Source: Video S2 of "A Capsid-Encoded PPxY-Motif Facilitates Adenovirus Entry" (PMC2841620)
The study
The authors examine how adenovirus enters cells, focusing on protein VI, an internal capsid protein, and on a short PPxY sequence motif (PPSY in adenovirus 5) within it. They test what this motif does, using a mutant.

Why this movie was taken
It compares protein VI expressed alone, without virus, under three conditions in live human U2OS osteosarcoma cells. Protein VI is fused to the red fluorescent protein mRFP, shown here in greyscale; bright signal is the fusion protein. Three labelled panels: left, wild type (VI-wt); middle, VI-M1, with PPSY changed to PGAA; right, VI-wt in a cell given nocodazole, which disrupts microtubules, before filming (5 µg/ml in the caption; the Methods appear to give 0.4 µg/ml). The Methods say drugs were not removed during acquisition. Nikon TE 2000 microscope, 1 frame per second in all panels, 120 frames; the printed clock runs from 00:00 to 01:59 (min:s). No scale bar is given.

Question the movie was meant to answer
How does the distribution and motion of protein VI over time compare between wild type, the motif mutant and nocodazole-treated cells?

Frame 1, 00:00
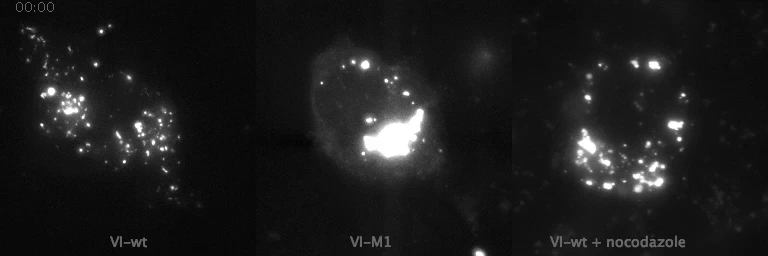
Adenovirus protein VI normally sits inside the capsid. In work on virus entry, it is released as the particle partly uncoats in the endosome, and its amphipathic helix helps to rupture the membrane. Its PPxY motif is of the type that binds WW domains, such as those of Nedd4-family ubiquitin ligases. Here VI-mRFP is made by the cell itself, so any sorting or movement depends on VI and host machinery alone. Microtubules are the tracks along which dynein and kinesin carry cargo; removing the motif or the tracks tests whether VI needs each one to spread and move.

Wild-type VI is already divided among many small, separate puncta, probably membrane-bound, clustered on either side of a dark area that is likely the nucleus and scattered into the cell's tapered ends. VI-M1 is instead concentrated in one large mass, probably juxtanuclear, with a few puncta and a faint cytoplasmic haze; the mass is saturated, so its inner structure is hidden. With nocodazole, wild-type VI remains in many separate bodies, but these include coarse, irregular clumps ringing a dark, presumably nuclear, region, as expected if vesicles cannot be dispersed. These are single cells that may differ in expression, and motion cannot yet be judged.

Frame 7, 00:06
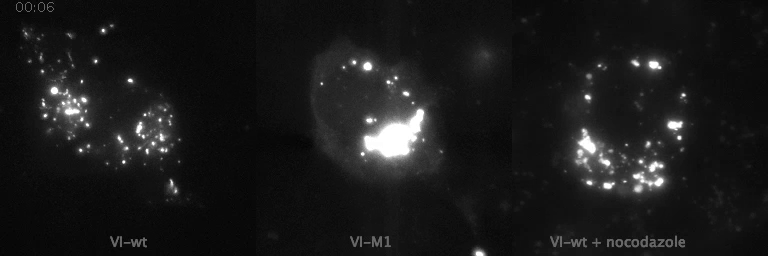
Wild-type VI rides on carriers that are being moved actively, within seconds and in a stop-and-go pattern. In the tapered end next to the right-hand cluster, an elongated punctum advances toward the tip, hesitates, then moves on until it lies close against another; whether they fuse is unresolved. A punctum along the nuclear margin stretches into a short streak around 00:04–00:05 and is compact again by 00:06. Such streaks could be tubular carriers or fast vesicles blurred during exposure. Many puncta in the two clusters, including the largest, stay nearly in place, so only part of the VI pool is travelling. Pauses and directed runs suggest motor transport, probably along microtubules.

VI-M1's mass and its surrounding puncta hold their positions, and with nocodazole the wild-type clumps keep almost the same arrangement. This early contrast fits a need for both the motif and the tracks, though six seconds could miss rare runs, and the mutant's saturated mass would hide internal motion.

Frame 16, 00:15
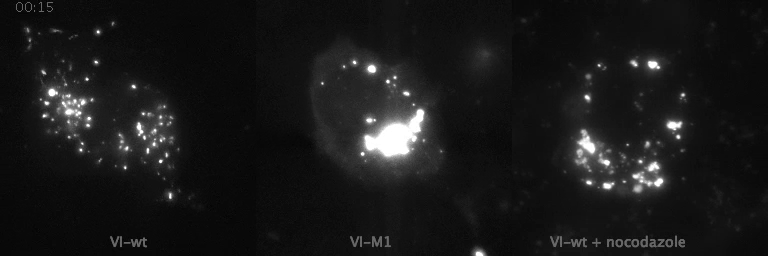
Wild-type VI carriers keep shuttling, and now apparently in both directions. The close pair in the tapered end comes apart from about 00:08: one punctum settles at the tip while a second, elongated one seems to track back toward the right-hand cluster by 00:12. This argues against the fusion left open earlier and would fit opposing kinesin and dynein activity, though identities are uncertain at one frame per second.

In that cluster, thin straight streaks cross between puncta around 00:08–00:09, then largely give way to compact spots, with several puncta spreading toward the tapered end. Their straightness suggests travel along linear tracks, probably microtubules. A bright punctum by the nuclear region blurs to a faint haze and a sharp one reappears nearby at 00:15, more likely movement out of focus than loss.

VI-M1's mass holds its shape while one bright peripheral punctum creeps slightly. Nocodazole-treated wild-type clumps show only slight jitter, strengthening the link between long runs and microtubules.

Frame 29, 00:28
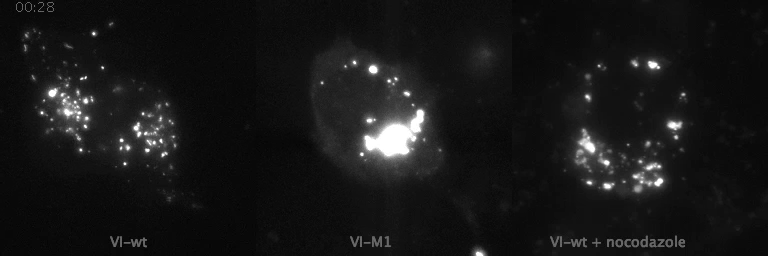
Wild-type VI carriers can wait and then run back toward the cell body, so the tapered tip noted earlier was a pause point rather than an endpoint. The punctum there holds until about 00:17, stretches at 00:19 into a long, slightly bent streak pointing at the right-hand cluster, and has left by 00:22. An elongated spot then appears at the cluster's near edge and seems to enter it by 00:26, though its identity is not certain at this frame rate. A sudden, track-like inward run probably means dynein pulling along a microtubule; the streak could be motion blur or a membrane tubule. The largest puncta in both clusters barely move, so a slower pool persists. The sharp spot over the nuclear region is again only a haze, consistent with defocus.

VI-M1's mass and satellite puncta, and the nocodazole-treated clumps, make no comparable runs, only small shifts. The contrast now extends to 28 seconds, making rare missed runs less likely.

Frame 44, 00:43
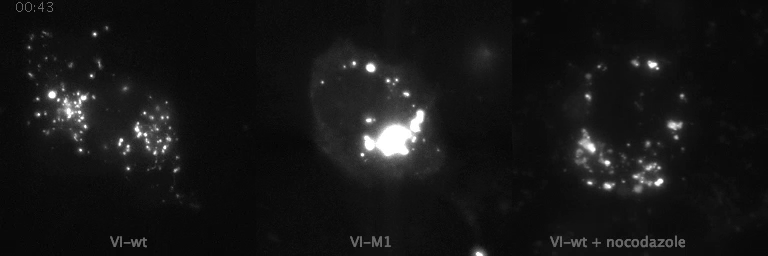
Wild-type VI carriers reverse along a shared route, most clearly in one isolated carrier between the two clusters. It brightens into view at 00:32, runs about three of its own lengths deeper into the gap by 00:36, then retraces the same line to its starting point by 00:40 and fades at 00:41, probably by leaving the focal plane. With no near neighbour to confuse it with, this is good evidence that one VI body can travel both ways on one path, as expected if it carries opposing motors on a microtubule.

Just outside the left-hand cluster the traffic is denser. Two elongated carriers lie there at 00:30, compact puncta sit back at the cluster edge by 00:36 and string outward at 00:38, and the outermost draws into a thin curved streak at 00:40 that leaves an elongated spot farther out by 00:43. Signal goes in and out along much the same line, though identities cannot be held.

The punctum over the nuclear region is sharp from 00:30 to 00:35, blurs, and sharpens again by 00:40 in nearly the same place while its neighbours stay sharp, supporting vertical movement over loss. The left cluster's largest body remains parked.

VI-M1 and nocodazole-treated clumps still only shift slightly, with no comparable excursions.

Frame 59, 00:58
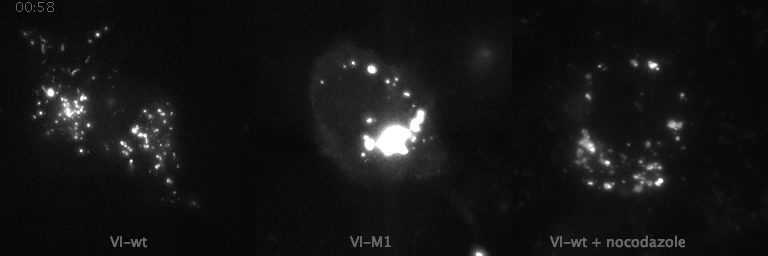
Wild-type VI carriers are now active at both ends of the cell, so the transport is not confined to one busy track. In the tapered end, several short streaks converge at 00:48 and give way to brighter spots by 00:50. More elongated signal lies between there and the right-hand cluster at 00:53–00:56, and compact puncta remain at 00:58. That cluster loosens on this side, probably because some carriers move outward, though exchange both ways is possible.

In the process beyond the left cluster, VI also outlines curved elements. A beaded arc keeps its place and curvature from about 00:46 to 00:50, and a ring-like loop forms at 00:54 and opens again within a second or two. A straight run blurred during the exposure would not hold a curve for seconds, so some VI probably coats thin tubules, although a string of closely spaced vesicles could look alike.

A punctum below the nuclear region, parked until 00:57, has by 00:58 jumped toward the nearby small group with a faint tail behind it. This suggests that stationary bodies can abruptly engage motors, so the slow and mobile pools probably exchange.

VI-M1's mass and satellites and the nocodazole-treated clumps still show only small shifts, with no such mobilization.

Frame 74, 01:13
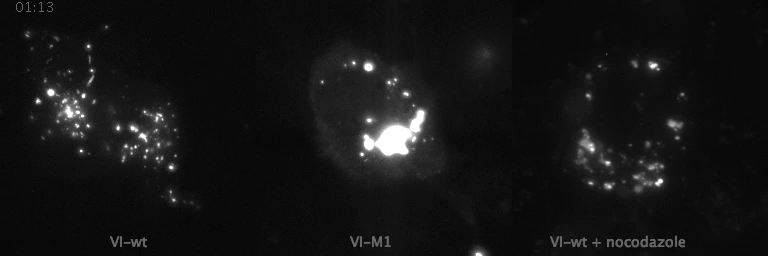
Wild-type VI carriers now line up along what looks like a single track, strong evidence that their paths are set by a filament rather than by diffusion, and they enter it from both ends. A small punctum that sat beside a brighter one in the process beyond the left cluster runs inward at 01:04–01:06 and stops. The brighter one follows along the same line between 01:06 and 01:08, then halts behind it. From the other end, a long streak at the cluster margin at 01:07 leaves a rod that joins the file and has stretched outward by 01:13, when the small punctum is also drawn out along the same gently curved line. Inward runs would fit dynein and the outward one kinesin, though blur or tubules could make the streaks.

The body that began moving at 00:58 apparently reaches the small group near the nuclear region by 01:00, supporting motor engagement after a pause. From that group, a punctum drifts away after 01:08 and stands alone by 01:13, more slowly than the long runs. The left cluster's largest body stays parked.

VI-M1's mass and the nocodazole-treated clumps hold their arrangement; one M1 satellite only creeps.

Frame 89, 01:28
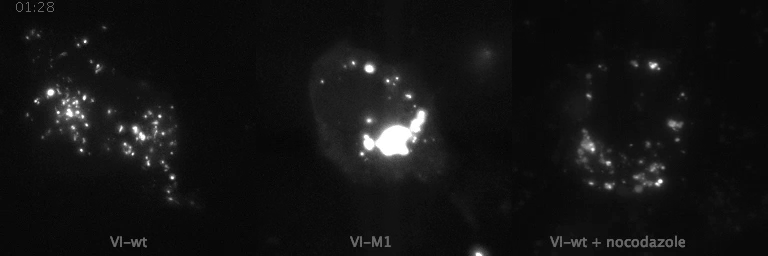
Wild-type VI carriers show a mode between parking and fast runs: local back-and-forth, as if opposing motors were pulling or carriers were switching tracks. The file outside the left cluster has broken up by 01:16. In its place a compact punctum and a short rod lie close together, and the rod changes angle repeatedly through 01:28 with little net progress. Crossing microtubules could explain this, though one bending tubule, or exchange between carriers, cannot be excluded.

Fast travel also continues, here outward. A punctum that had waited nearer the cluster sets off after 01:24, and by 01:27 it lies beside the brighter punctum farther out, having covered several of its own lengths in about three seconds, as kinesin would carry it. The brighter body stretches into three beads at 01:25, so it is probably a small group of carriers or a beaded tubule.

A bright punctum at the right-hand cluster's edge creeps toward the tapered end until about 01:23, then stalls or slips slightly back, so VI carriers span a range of speeds. The haze over the nuclear region, which has drifted sideways, becomes a sharp spot by about 01:20, supporting vertical movement. The left cluster's largest body stays parked.

VI-M1's mass and the nocodazole-treated clumps show no comparable travel or reorientation, so even this shorter-range activity appears largely confined to the untreated wild-type cell.

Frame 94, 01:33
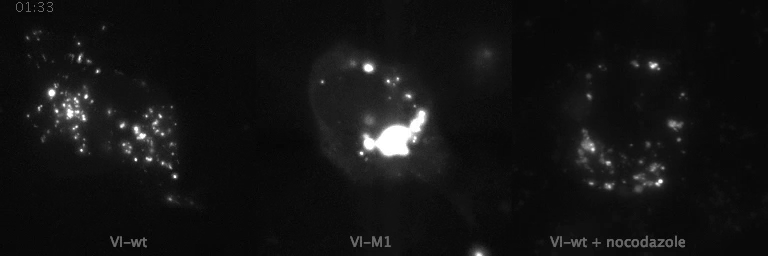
Wild-type VI carriers clear a stretch of the cell within a second or two, the speed expected of motor-driven transport. Puncta strung along the neck between the right-hand cluster and the tapered end are still present at 01:29. At 01:30 a bent streak occupies the upper neck, and by 01:32 one bright punctum remains there, with an almost empty gap before the faint signal at the tip. Probably some carriers ran inward, as dynein would pull them, though one frame per second cannot trace each one. Beyond the left cluster, a long curved streak crosses the process at 01:29–01:30 and rods still shift and change angle, so both ends stay active.

VI-M1's bodies do not travel. From 01:31 two satellites on different sides of the nuclear region fade to haze together, without moving sideways, and the mass swells at 01:32 and shrinks back. Such a joint change points to a drifting focal plane rather than to movement of individual bodies; satellites at other heights in the cell stay sharp. The nocodazole-treated clumps keep their arrangement.

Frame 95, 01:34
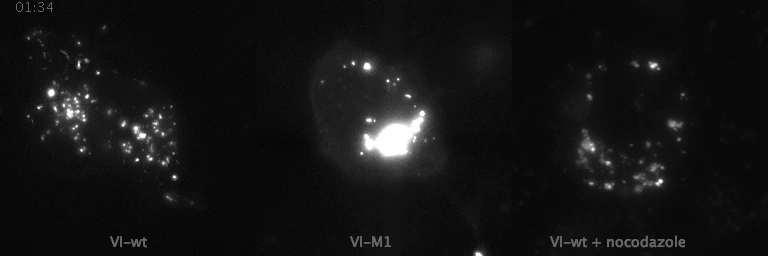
VI-M1 bodies have not travelled over this second; the focal plane of that cell has jumped back. The two satellites that had faded to haze, one beside the mass and one near the large satellite on the far side of the nuclear region, return together as compact spots in the same places. The one beside the mass again has a smaller body next to it. Their joint loss and recovery is therefore poor evidence that M1 bodies are mobile in any direction.

At this plane the arm extending from the mass resolves more clearly into beads, with a rounded body at its tip. At least the margin of the M1 accumulation is therefore probably built from clustered bodies, although the saturated centre could be either packed vesicles or aggregate.

Wild-type VI carriers make only small shifts, with the neck toward the tapered end still sparse, and the nocodazole-treated clumps keep their arrangement.

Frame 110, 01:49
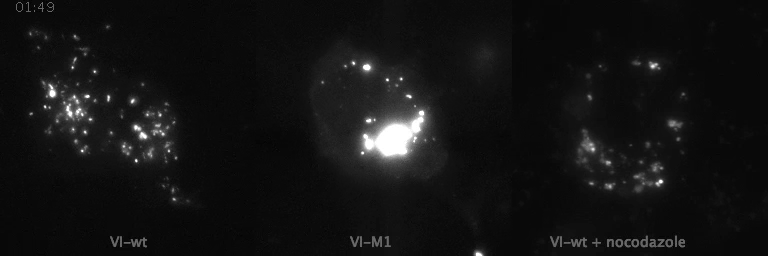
A single wild-type VI carrier reverses in the neck of the cell. An elongated carrier near the tapered tip runs inward from 01:42, covers more than half the neck by 01:44, turns, and glides back to the tip by 01:49 at about half the inward speed. It is nearly alone there, so its identity is fairly secure, and the turn fits dynein and kinesin acting on one body. Before that, the bright punctum in the neck becomes a long beaded streak at 01:36 and a short rod at the right-hand cluster's lower edge by 01:39, another inward run.

The left cluster's largest body, still in place, is joined by a short rod that moves out of the cluster and lies against it at 01:35. A thin extension then emerges on the opposite side by 01:37–01:39 and persists through 01:49, so it is not motion blur. The rod may have slid past and docked there, or a tubule may have been pulled out; in another movie of the study, wild-type VI also marks tubules that stay attached to bright bodies for many seconds.

Between the clusters, probably above or below the nucleus, two puncta glide roughly in parallel at an intermediate speed. One sharpens from haze as it goes, so its motion is probably both lateral and vertical.

VI-M1's mass and nocodazole-treated clumps show no such runs.

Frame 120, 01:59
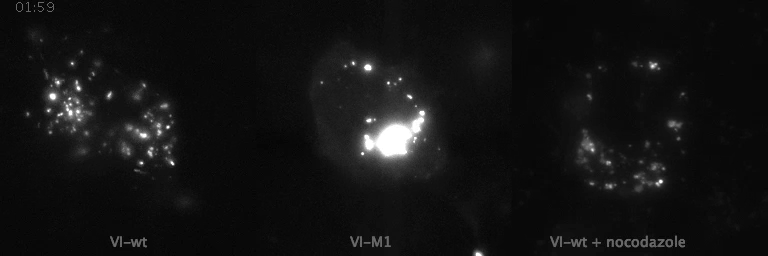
Wild-type VI carriers keep running to the end of the movie. A rod outside the left cluster advances toward it between 01:54 and 01:56, pauses, and lies against a punctum at its margin by 01:59. From 01:56, a bent streak leaves the neck and slides to just below the right-hand cluster. Both would fit dynein, and with the reversals seen earlier the traffic is two-way. Many of the cell's other spots blur together at 01:59, so the fading tip is mostly a focus shift, not emptying.

The extension on the largest body behaves like a separate carrier. By 01:50 it is a short straight rod barely touching the body, at 01:51 it has swung round to point another way, and by 01:52–01:54 it is a compact spot clear of the body, which looks round again. This favours a docked elongated carrier letting go, although a tubule that had pinched off would look the same.

VI-M1's mass and the nocodazole-treated clumps end nearly where they began. In these cells, over two minutes, long runs are seen only with both an intact PPxY motif and untreated microtubules. The motif probably helps VI reach mobile carriers through a WW-domain partner; M1's accumulation could also be immobile aggregate, and each condition is essentially one cell.

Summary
Protein VI made without other viral proteins enters a dynamic set of small, probably membrane-bound carriers when its PPxY motif and the cell's microtubules are intact. At 00:00 wild-type VI is already spread over many puncta flanking the probable nucleus. Some carriers pause, run and reverse: one leaves the tapered tip at about 00:19–00:22, an isolated one goes out and back on one line at 00:32–00:40, several align along a curved path at 01:08–01:13, and another turns round in the neck at 01:42–01:49. Such paths fit dynein and kinesin working along microtubules, though no motor or track is labelled. Curved elements that hold their shape for seconds (00:46–00:50) suggest that VI also marks tubules. Large bodies mostly stay parked, but a punctum set off at 00:57–00:58, so the slow and mobile pools probably exchange.

VI-M1 sits mainly in one saturated, probably juxtanuclear mass, with a few satellites and faint cytoplasmic haze. Its satellites only creep, and their joint blurring and sharpening at 01:31–01:34 was a focus change. With nocodazole, wild-type VI remains in separate clumps around the nuclear region that only jitter.

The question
The movie answers clearly for these cells, partly in general. Wild-type VI is dispersed and includes fast, directed carriers moving both inward (00:19–00:22, 01:36–01:39) and outward (01:24–01:27). VI-M1 is concentrated and makes no long runs; 00:00 and 01:59 show nearly the same layout. Nocodazole-treated wild-type VI stays in multiple bodies but also lacks runs. After one minute a spot is still found at the same place for about 15% of wild-type spots (7% expected by chance), 48% of M1 satellites, some of whose losses come from focus, and 64% of spots under nocodazole, even though that cell's signal fades to about a third. Long-range motion therefore appears to need both motif and microtubules. The movie cannot show which partner binds the motif, whether M1 is aggregated or membrane-bound, whether microtubules were fully lost, or how expression level contributes. Each condition is essentially one cell, and saturation hides motion inside M1's mass, whose outline also changes with bleaching and focus.

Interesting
1. Nocodazole stops the runs without reproducing M1's single mass. The motif may therefore act before transport, in sorting VI onto carriers; other work finds that this mutation impairs Nedd4.2 binding and abolishes VI ubiquitylation (PMC5325606). Moderately sure, since drug timing and expression could matter. Test: treat M1 cells with nocodazole, follow wild-type VI through washout, and co-image Nedd4.2.

2. Wild-type VI's largest parked body is touched by a rod at 01:35, shows an extension on its other side by 01:37–01:39, and loses it as a separate spot at 01:51–01:54. A carrier docking and leaving fits best; a tubule undergoing fission, by which large bodies would feed the mobile pool, remains possible. Low confidence. Test: faster, volumetric imaging with a membrane marker, and photoactivation of a large body.

3. Isolated carriers reverse on their own path at 00:32–00:40 and 01:42–01:49, the second going in about twice as fast as it comes out. One VI body probably carries both motor types at once. Moderately sure that they reverse, less sure why. Test: label microtubules, image faster, and inhibit dynein to see whether inward legs alone are lost.

